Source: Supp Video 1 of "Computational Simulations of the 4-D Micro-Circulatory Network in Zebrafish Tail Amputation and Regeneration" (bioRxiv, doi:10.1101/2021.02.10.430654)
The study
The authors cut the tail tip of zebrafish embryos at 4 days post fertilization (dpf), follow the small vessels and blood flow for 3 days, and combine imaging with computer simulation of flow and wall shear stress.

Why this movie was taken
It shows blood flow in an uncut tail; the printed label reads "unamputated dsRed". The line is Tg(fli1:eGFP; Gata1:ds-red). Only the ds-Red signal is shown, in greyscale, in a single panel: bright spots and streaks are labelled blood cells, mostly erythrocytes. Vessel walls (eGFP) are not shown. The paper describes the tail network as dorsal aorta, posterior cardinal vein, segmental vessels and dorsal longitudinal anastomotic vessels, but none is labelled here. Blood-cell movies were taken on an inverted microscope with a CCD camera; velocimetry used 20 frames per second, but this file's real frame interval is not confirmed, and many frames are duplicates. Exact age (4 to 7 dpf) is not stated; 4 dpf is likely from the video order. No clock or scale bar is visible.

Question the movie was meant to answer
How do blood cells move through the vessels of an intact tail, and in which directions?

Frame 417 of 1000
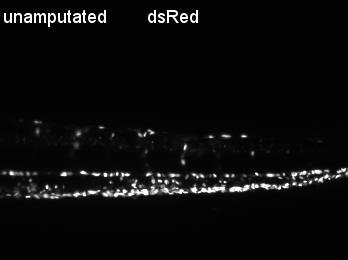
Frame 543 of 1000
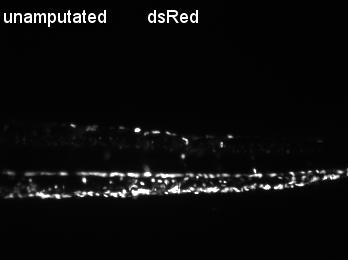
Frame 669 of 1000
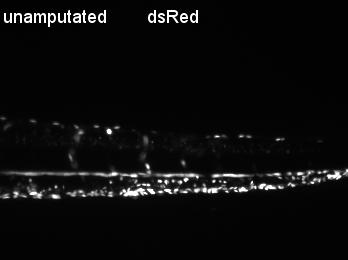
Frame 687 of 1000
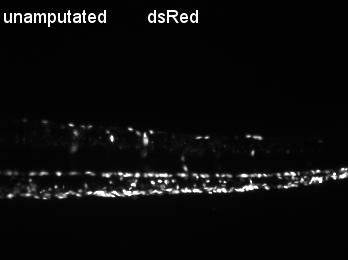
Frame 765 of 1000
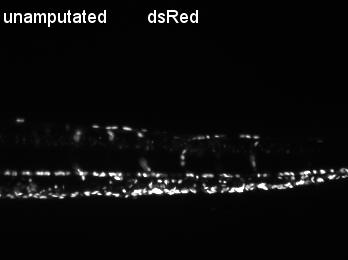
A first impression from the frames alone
One small segmental vessel may carry red cells both ways. The notes explain two-way traffic here by a left artery and a right vein superimposed. Focus does not sort the directions cleanly, though. A sharp, bright cell climbs, halts below the DLAV by 669 and runs back down by about 705. A second sharp cell descends before 813, while dim cells climb at other times. At the first vein, by contrast, sharp cells consistently descend and dim ones climb. A vessel with nearly balanced end pressures could reverse, or two vessels could join near the top at similar depth. In other work, intersegmental vessels settle into artery or vein as they remodel, so a vessel with undecided flow would be informative.

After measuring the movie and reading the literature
Two overlapping vessels look like one two-way vessel
Red cells do go up and down at one spot in this fish tail, but focus and the route of the four bright descending cells point to two overlapping vessels, an artery going up and a vein coming down, joined at the top.

No vessel-wall image exists for this movie, so the two lumens proposed here are inferred, not seen.

The first reader saw something real. In one sparsely used segment of the intact tail, red cells go both up and down. I measured 11 ascents and 10 descents on almost the same projected path, including the very bright cell that climbs at frames 645-657, waits near the top, and comes down at 685-703.

Is this one vessel changing direction or two in line? Focus favours two. In the lower half of the segment 10 of 11 ascending cells are 5-6 px wide, while 10 of 10 descending cells are 3-4 px; the faintest ascent, at 4 px, overlaps. Cells sharpen at the apex just before turning down. Position does not help: the paths agree within a pixel or two.

The exit route is stronger. If the flow in a single artery reversed, cells would return to the aorta. Instead 4 of 4 bright descending cells pass it. Three then creep down a small channel to the caudal vein over some 70-80 frames, and the bright one lodges just below the aorta, where a spot remains to the end. A further cell was already descending that channel when the movie began, and none moved up it. The six faint descents could not be followed so far. An earlier timing test was inconclusive (p = 0.19) and its replacement was chosen afterwards (p = 0.026, two events), so I rely on the direct tracks.

Traffic also overlaps: a dim cell climbs at 669-681 while the bright one waits, and remains at the apex as the bright one leaves. Three other ascending cells turned left along a lower dorsal strand, so the apex is a branch. Why the bright cell waited there, or lodged later, is untested.

Crossing up and down tracks occur at x about 147 in this movie and in one segment of each of the two amputated-tail recordings; another segment is one-way.

The source paper gives the general explanation: blood 'recirculates between two SVs in parallel', citing this movie. Figs 2d, 3b, 5 and S1 draw arterial and venous vessels in pairs. The nearest paper opened, PMC5747476, tracks cells along the same artery-to-vein route at 4 dpf. What is left as new is only the tracking of these particular cells. Reversal in a single vessel stands at about 2%; an eGFP volume of the segment would settle it.

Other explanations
Single lumen whose flow reverses, about 2%. For: same projected path, and one cell goes up and returns. Against: 4 of 4 bright descents exit past the aorta instead of re-entering it; width differs with direction in 20 of 21 tracks; up and down tracks overlap in time.
Three-way vessel joined to both aorta and caudal vein, about 3%. For: explains an aortic entry and a venous exit on one path. Against: focus differs by direction, cells turn at the apex, and none of the channel cells moved up.
Tracking or playback artefact, about 1%. Against: no duplicate kept frames, neighbouring vessels run steadily, the bright cell is unmistakable.

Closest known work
Nearest paper opened: PMC5747476 (passages read). Same: 4 dpf zebrafish, dsRed red cells manually tracked, route aorta - intersegmental artery - DLAV - intersegmental vein - cardinal vein; its model pairs each artery directly with a vein. Differs: it measures cell flux, not the look of superimposed vessels in side view. Left as new: only the tracks of individual cells in this one segment, which agree with that route. PMC6737902 (passages read): transient three-way ISV-aorta-PCV connections that settle as artery or vein; the first reader's 'undecided' vessel would resemble these, and our tracks do not need one. PMC10721208 (passages read): DLAV flow need not follow one direction. PMC6294260 (keyword search only, no useful passage): ISVs becoming veins under flow. PMC13351919 and PMC11480766 (not opened, abstract openings only): red cells lingering at bifurcations.

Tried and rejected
Sideways separation of up and down paths: lower-half mean x 107.0-108.0 up, 107.0-108.7 down; does not separate two lumens. Below-aorta timing over three bright descents: p = 0.19, confounded after about 720 by the lodged cell; onsets before 700: 2 of 2, p = 0.026, post hoc. The same trace fell near some ascents (frames 45, 495, 645), which could have meant cells moving up from the channel; a check shows they were moving down into the vein. Heartbeat search: only slow drift. Faint ascent during 773-797: near noise, not counted. Video 5, x about 110: aliased.

